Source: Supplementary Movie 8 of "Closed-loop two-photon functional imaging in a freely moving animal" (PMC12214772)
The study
The authors build a two-photon microscope that tracks one neuron in real time and images the volume around it in unrestrained, crawling Drosophila larvae.

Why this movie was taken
To test recording from central brain cell bodies, here the Mooncrawler Descending Neurons (MDN), a bilateral pair of command neurons. Genotype MDN>GCaMP6f,mCherry: GCaMP6f (green channel) reports calcium; mCherry (red channel) is calcium-insensitive and is the reference. Top left: infrared view of the larva, offset for stage motion, with behaviour label and clock; the white square is a laser artifact, pink dots mark the approximate tracked location. Bottom left: a scrolling trace (apparently the green/red ratio), shaded teal for forward and red for backward crawling. Right: maximum-intensity projections (XY plus two side views) of green (top) and red (bottom), not registered; the dotted outline probably marks the tracked cell bodies. The roughly 150 × 150 × 50 µm volume also contains autofluorescent tissue (likely esophagus, trachea, cuticle). Scale bars 1 mm, 50 µm and 5 s. Clock 2834 to 3415 s.

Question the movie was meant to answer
Can the tracked cell body's signal be followed during free crawling, and does it vary with behaviour?

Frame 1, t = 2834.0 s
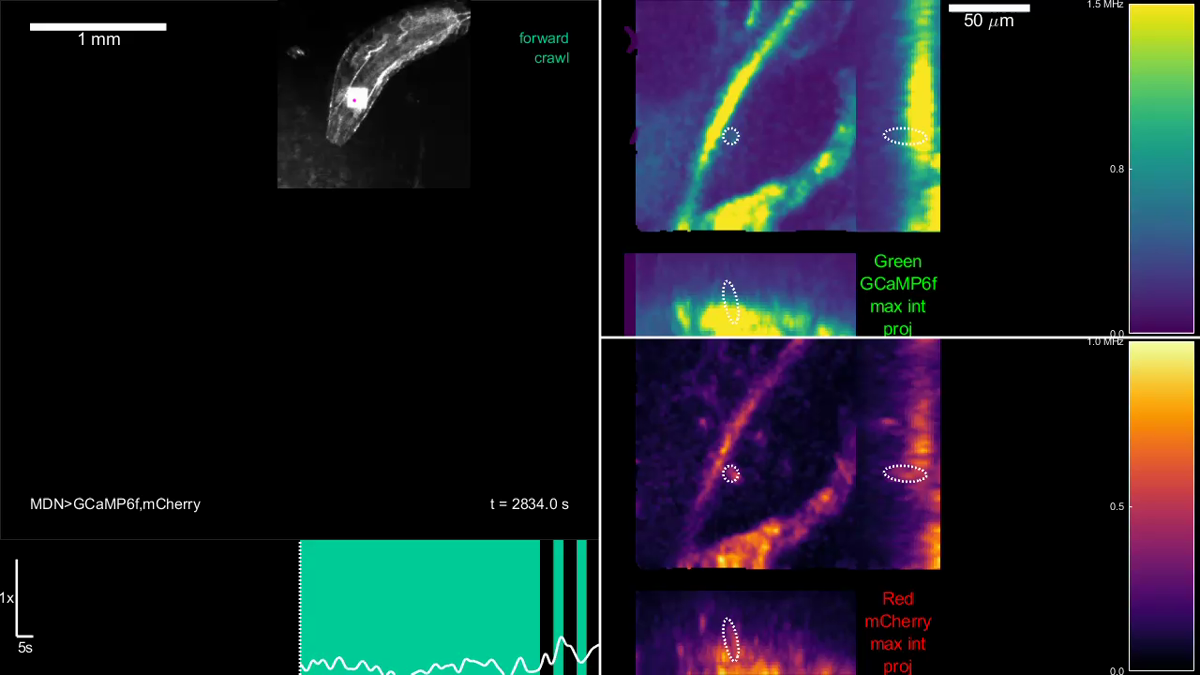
MDN are descending command neurons: their cell bodies sit in the brain and their axons run into the ventral nerve cord. Other work shows that activating them makes a larva crawl backward, partly by engaging backward-promoting premotor circuits and, through inhibitory partners, suppressing forward ones. MDN should therefore be quiet while the posterior-to-anterior muscle waves of forward crawling run, and become active around reversals. Spiking would let calcium into the cell body, where GCaMP6f brightens; mCherry should change only with movement or focus, so the ratio helps separate activity from the jostling of a brain inside a crawling body.

The larva is now crawling forward, and the tracked cell, near the tapered, presumably head end, appears to be at low calcium. Its outline holds a modest mCherry spot but little distinct GCaMP6f signal, and the ratio starts near the bottom of its range. The long strand and curved mass that dominate both channels are probably autofluorescent trachea, gut or cuticle, so their brightness does not report neural activity. The trace plotted ahead of the present stays low, with small ripples, through more than a minute of forward crawling, then rises as that bout breaks up. No reversal has occurred yet, so this serves as the forward-crawling baseline.

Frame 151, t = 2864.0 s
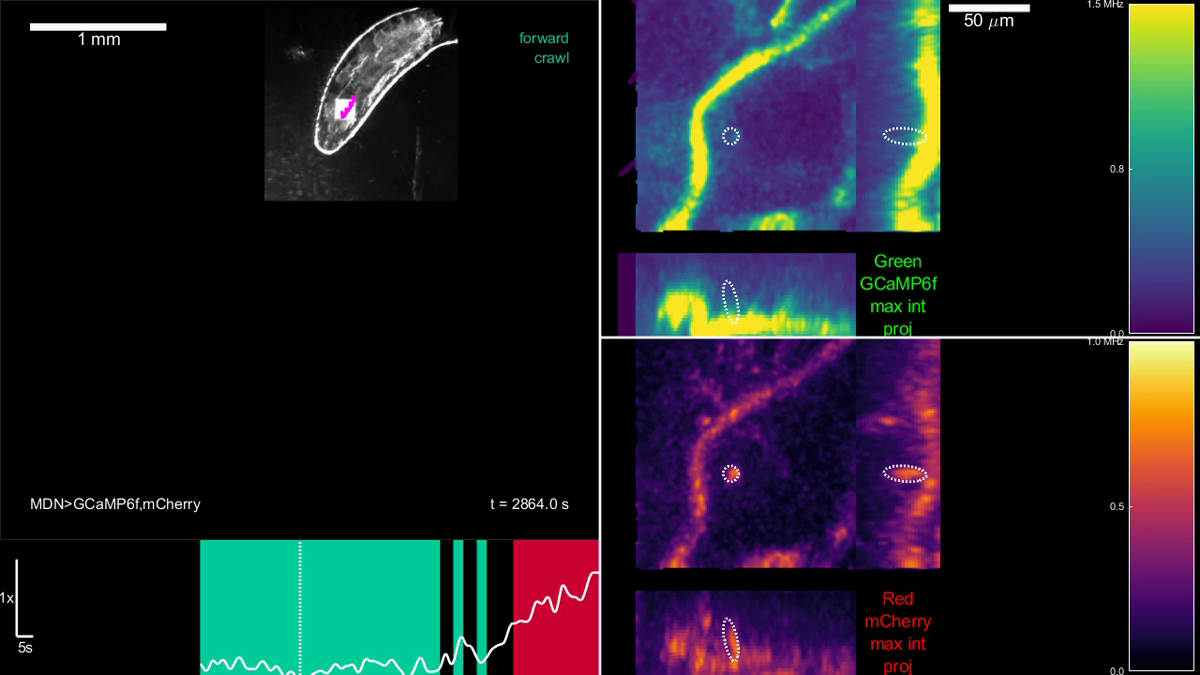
The MDN cell stays quiet while the larva keeps crawling forward, as expected if the command for reversal is not being issued. The tracked cell's path runs toward the tapered end, which supports that end being the head, and progress is slow, roughly 0.15 mm in 30 s. The mCherry cell body now stands out clearly within its outline, yet no matching GCaMP6f spot appears and the ratio only ripples near its floor. The cell is therefore present and tracked but low in calcium. Its mCherry flickers from one volume to the next without a lasting change.

The neighbouring strand bends and partly straightens before folding sharply, and the curved mass largely leaves the volume, so tissue around the cell is being deformed, probably by the crawling waves. Because the ratio holds through this, motion alone does not produce a large false calcium signal here. The plotted future shows the ratio climbing around a backward bout about a minute away, which remains to be tested.

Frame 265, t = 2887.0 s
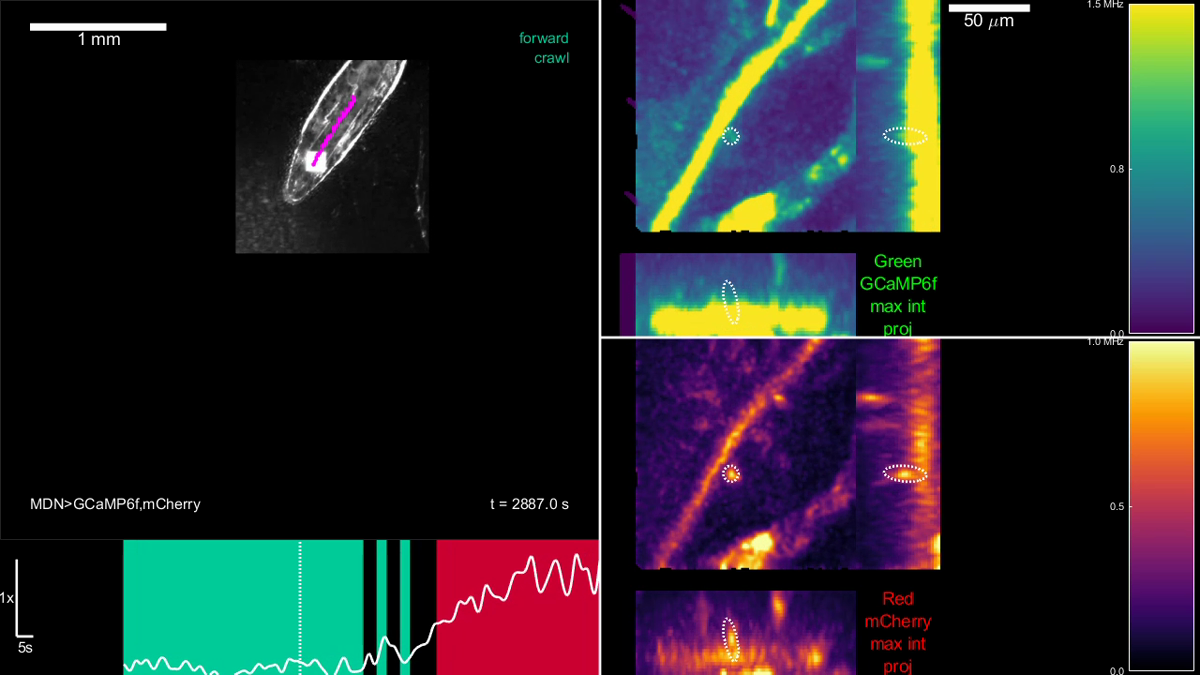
The MDN cell remains quiet even as forward crawling becomes more effective. The larva straightens and carries the tracked cell about 0.45 mm headward in 23 s, roughly four times its earlier pace, so stronger forward locomotion brings no visible rise in this cell's calcium. That fits a neuron whose command is reserved for reversal, though low somatic calcium cannot exclude sparse spiking.

The mCherry cell body stays within its outline with an unchanged average brightness, while GCaMP6f still shows no distinct spot and the ratio only ripples near its floor. The neighbouring strand unfolds early and then lies close beside the cell, probably because the tissue around the brain is being stretched as the body straightens; the curved mass returns nearby. The strand lies mostly at a different depth, and its shift causes no sustained ratio rise, which strengthens the case against a large movement artifact. The larva has not yet reversed.

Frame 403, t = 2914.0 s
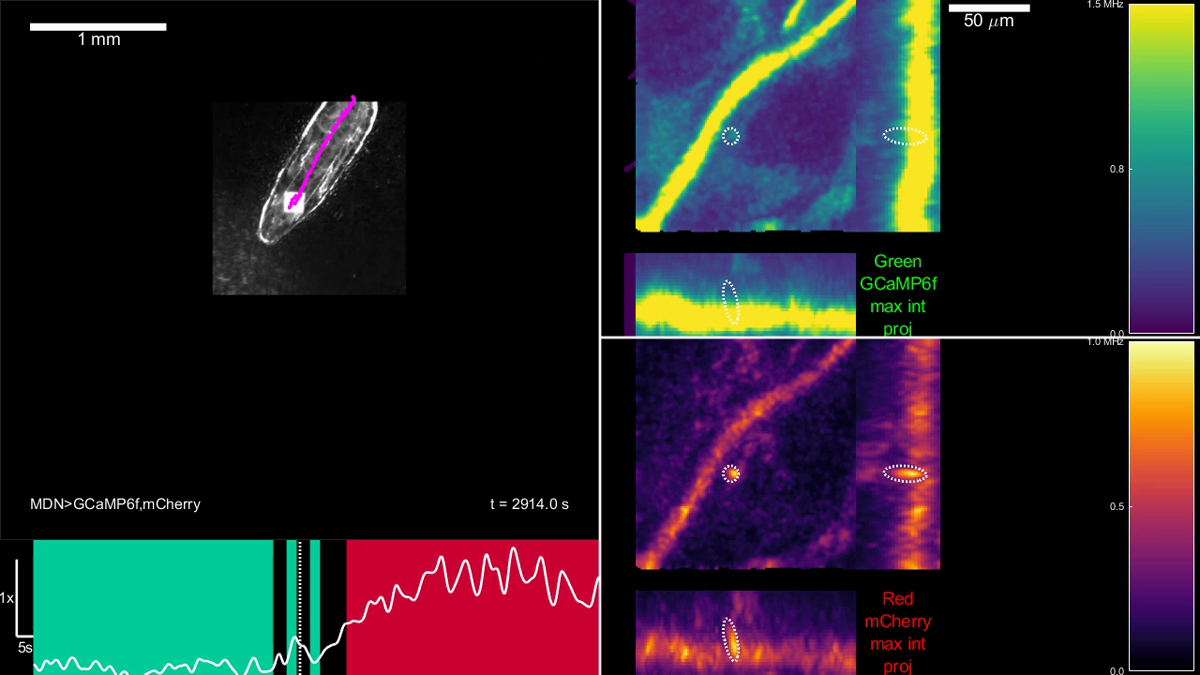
The larva is leaving sustained forward crawling, and the MDN cell may be showing its first small calcium rise. The long bout ends near 2906 s; the front of the body then pulls back about 0.07 mm and the head swings sharply to one side at about 2908 to 2909 s before straightening by 2910 s. A forward fragment of about 3 s and the present gap follow. This looks like a head sweep, in which a larva halts its waves and probes to the side before choosing its next movement. Most of the roughly 0.35 mm headward progress came before 2901 s.

The ratio stays at its floor until the bout ends, makes a step to about 0.2x, then climbs to about 0.45x near 2912.5 s, after the head has straightened, and is now falling. This could be weak MDN drive building as the forward rhythm falters, still below what a reversal needs; no sustained backward crawling has begun.

Movement is a real alternative: the bump follows a large displacement of the head, the strand bends, and the curved mass leaves the volume. In an MDN larva carrying calcium-insensitive GFP, filmed in the same study, the ratio also makes swings of up to about 0.5x, so a bump this small is only suggestive. The larger plotted rise, with backward crawling labelled from about 14 s ahead, will be the stronger test.

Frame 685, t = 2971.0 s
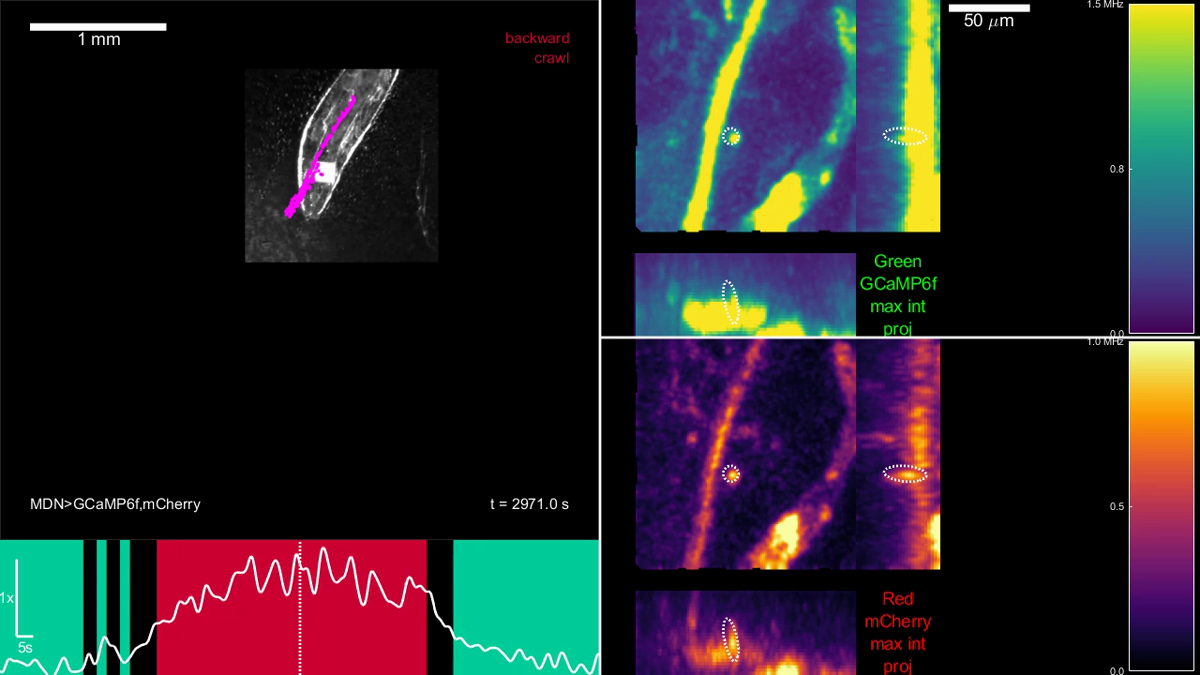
The MDN cell is now active while the larva crawls backward, as expected of a reversal command neuron. GCaMP6f forms a distinct spot inside the outline, separate from the strand, and averages more than twice its forward-crawling level over the bout so far, while mCherry is unchanged. Calcium therefore explains the ratio rise, to about 1.4x above its floor, better than movement or refocusing does.

The earlier small bump fell back nearly to the floor by about 2918 s, so it was not the start of a continuous build-up. A second climb then began, the head swept to one side again at about 2922 s, and the backward label followed at about 2928 s. Calcium thus rises about 10 s before the label but only 2 to 3 s before this head sweep and the brief pull-back that comes with it. The order fits MDN drive helping the larva drop forward crawling and then reverse, although it does not prove causation.

The cell retreats about 0.35 mm tailward in discrete steps roughly every 7 s, each presumably one head-to-tail backward wave. Sustained calcium suggests continued drive rather than a single trigger. The ratio oscillates at the same rhythm, cresting 1 to 3 s after most later steps. Waves could be feeding back onto MDN, but a GFP-expressing MDN larva from the same study shows a similar rise of about 0.15x after each backward step, so residual motion probably accounts for much of the ripple, though not for the raised mean.

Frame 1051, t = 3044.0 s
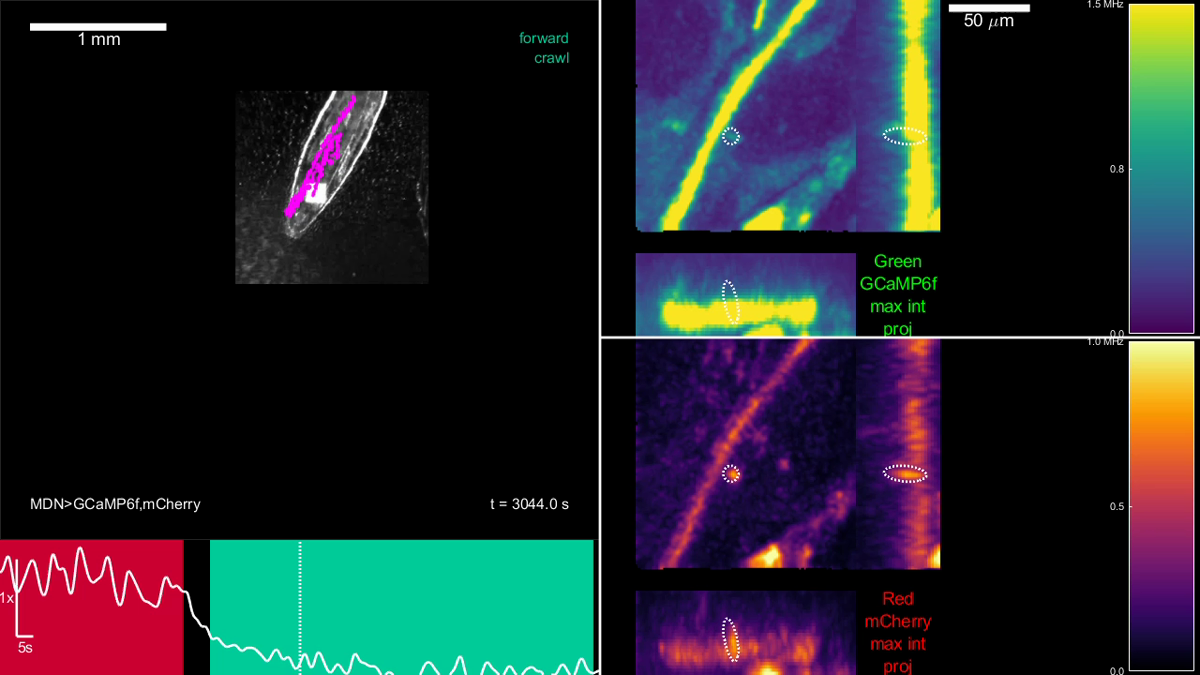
The MDN cell switches off as the larva stops reversing and returns to forward crawling. Its ratio peaks at about 1.6x above the floor near 2978 s, and successive peaks then shrink while backward crawling continues. The backward steps also spread out, from about 7 s apart to about 9 s by 3000 to 3009 s, so the wave rhythm slows as MDN calcium wanes; the slowing could be a consequence of weaker drive or could share its cause.

The steepest fall, from roughly 1.1x to 0.5x, spans the unclassified gap from about 3009 to 3017 s. Within it the head swings to one side near 3012 s and straightens, so the switch back passes through a head sweep, as the switch into reversal did. Forward crawling resumes before the signal reaches its floor, which it nears by 3044 s. The cell retreats about 0.3 mm further in this interval, then moves between 0.4 and 0.5 mm headward.

GCaMP6f no longer forms a distinct spot, while mCherry still fills the outline, so the cell remains tracked and its calcium has dropped. GCaMP6f typically decays in about a second or less, so this tens-of-seconds decline probably reflects waning input or firing, perhaps with slow somatic calcium clearance. Forward circuits may therefore restart once MDN drive falls below a threshold, without needing complete silence.

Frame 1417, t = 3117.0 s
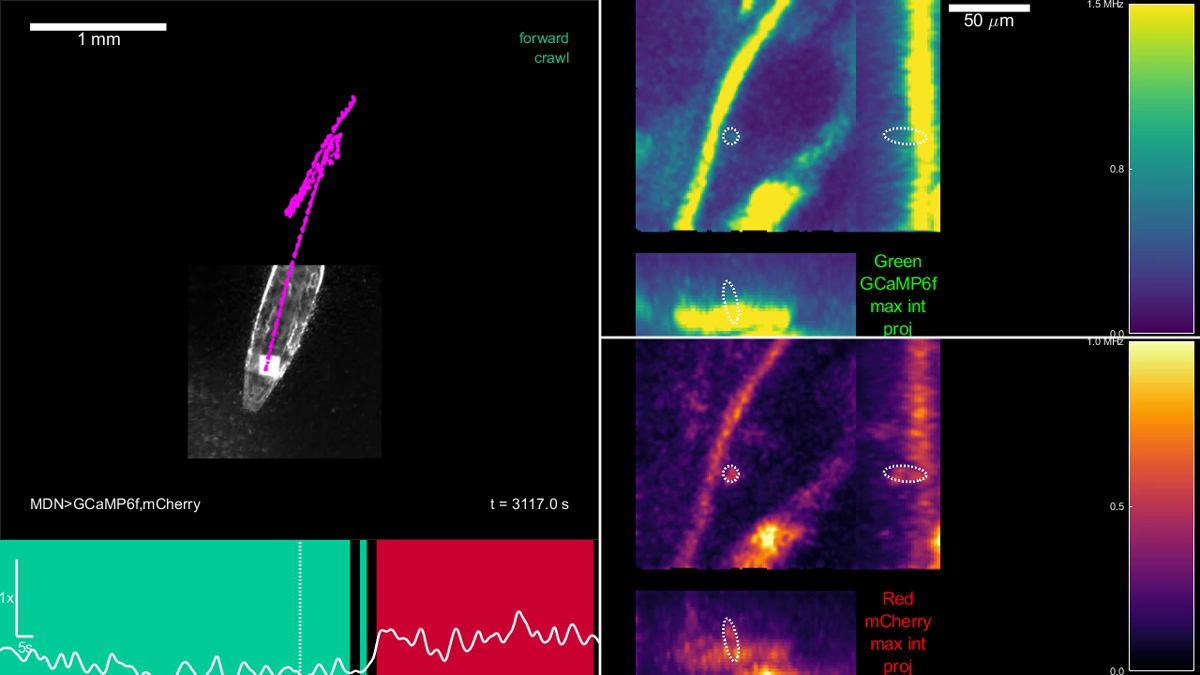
The MDN cell has returned to its quiet state and stays there through a second long forward bout, so the reversal left no lasting rise in its calcium. The last of the decline ends by about 3058 s, and the ratio then shows only brief bumps of up to about 0.25x.

Forward progress strengthens as this residual signal disappears: the larva carries the cell about 1.3 mm headward, at roughly 15 µm/s before 3080 s and 22 µm/s afterward. Fading MDN drive may have released forward circuits fully, but much of the acceleration follows the arrival at the floor, so a direct link is uncertain.

GCaMP6f shows no distinct spot throughout. The mCherry cell body flickers from volume to volume but averages the same as in the first forward bout, so neither bleaching nor a drift in depth explains the low ratio. The curved mass grows nearby without a ratio rise, so such movement does not easily mimic MDN activation. The next plotted rise, closely preceding another reversal, has yet to be reached.

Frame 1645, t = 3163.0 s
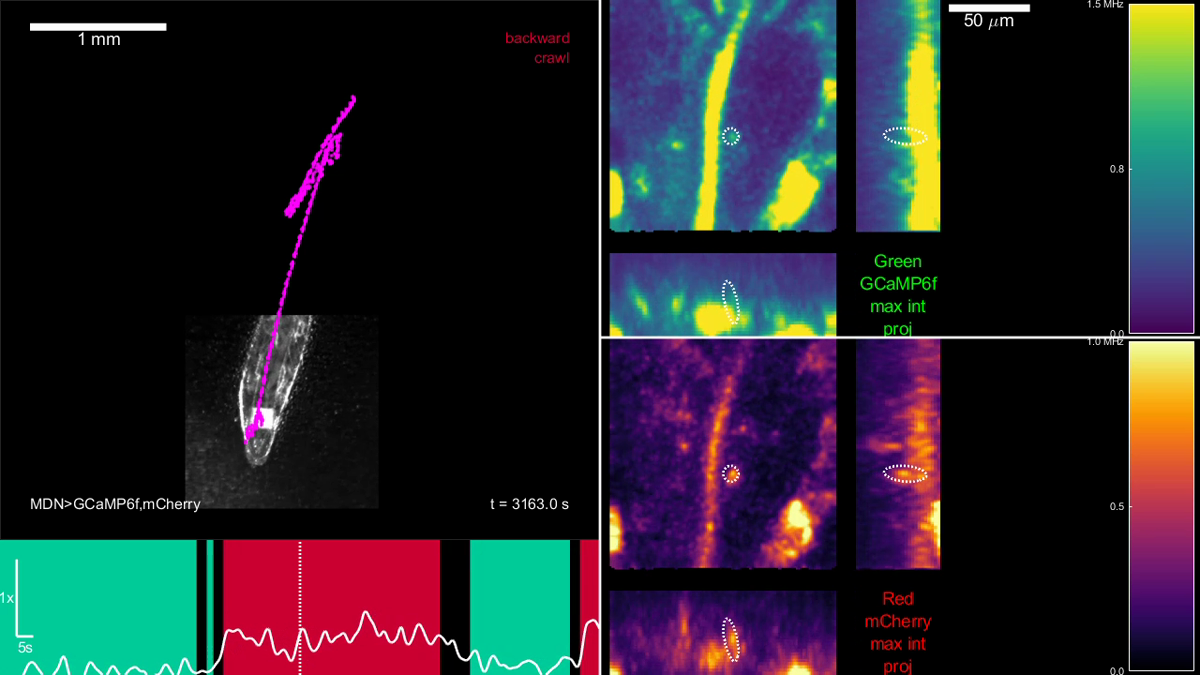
The MDN cell switches on again as the larva makes its second reversal, repeating the sequence seen in the first. Forward crawling carries the cell about 0.5 mm headward and falters near 3132 s; the head swings sharply to one side at about 3133 s, straightens within a second or so, and the first pull-back comes near 3139 s, with the backward label at about 3140 s. So this reversal, like the first, is preceded by a head sweep. The ratio is at its floor during the sweep and leaves it near 3136 s, 2 to 3 s before the first pull-back, then reaches about 0.5x within seconds. The brief lead again suggests that MDN drive helps launch the reversal.

The ratio then swings between roughly 0.2x and 0.6x as the cell retreats about 0.2 mm from its furthest point, in steps near 3139, 3147 and 3158 s. This response is faster to rise but weaker than the first. GCaMP6f is only faint within the outline, while mCherry marks the cell clearly; the nearby strand could contribute some signal. Backward crawling continues at ratios near those at which forward crawling resumed earlier, which weakens my simple threshold idea: recent circuit state, MDN's unrecorded partner cells or lagging somatic calcium probably also matter.

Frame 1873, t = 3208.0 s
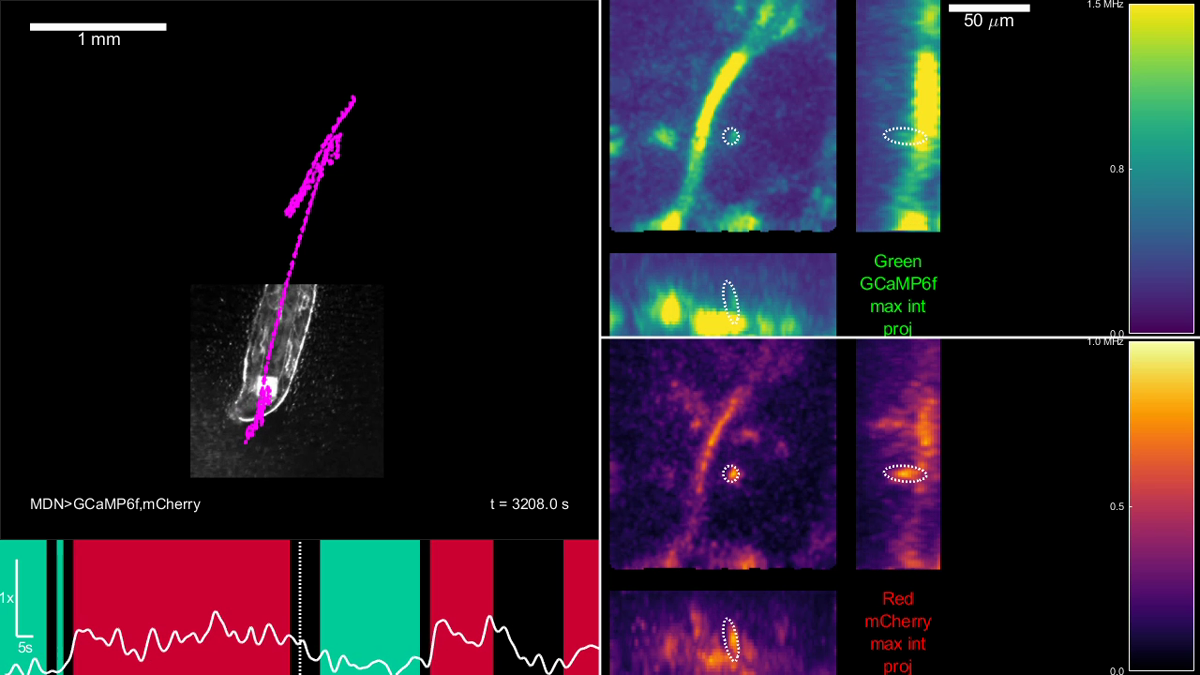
The MDN cell keeps working at a moderate level for nearly all of this interval, and the second reversal ends near 3205 s with its calcium still above the floor. The ratio swings mostly between about 0.3x and 0.6x and peaks near 0.8x at about 3183 s, half the first reversal's peak. Backward crawling still lasts about 65 s, so a strong MDN response is not needed to sustain it; partner cells and the wave circuits probably share the load. In other work, larvae can even back away from a dead end without MDN output [PMC7605633].

The cell retreats about 0.25 mm, in steps near 3171, 3181, 3192 and 3205 s, slower than the roughly 7 s rhythm of the first reversal. The head then bends to one side in the unclassified gap, a head sweep at the switch out of reversal like the one after the first.

mCherry marks the cell brightly, while GCaMP6f shows no distinct spot at the end, when the ratio is about 0.4x. The highest peak coincides with the backward step near 3181 to 3183 s, when the strand folds sharply; the fold near 3193 s comes with a smaller rise to about 0.6x. A GFP-expressing MDN larva in the same study shows step-locked rises too, so movement probably adds to these peaks. The average level, about 1.5 times the forward-crawling GCaMP6f signal with unchanged mCherry, is the safer evidence for MDN activity.

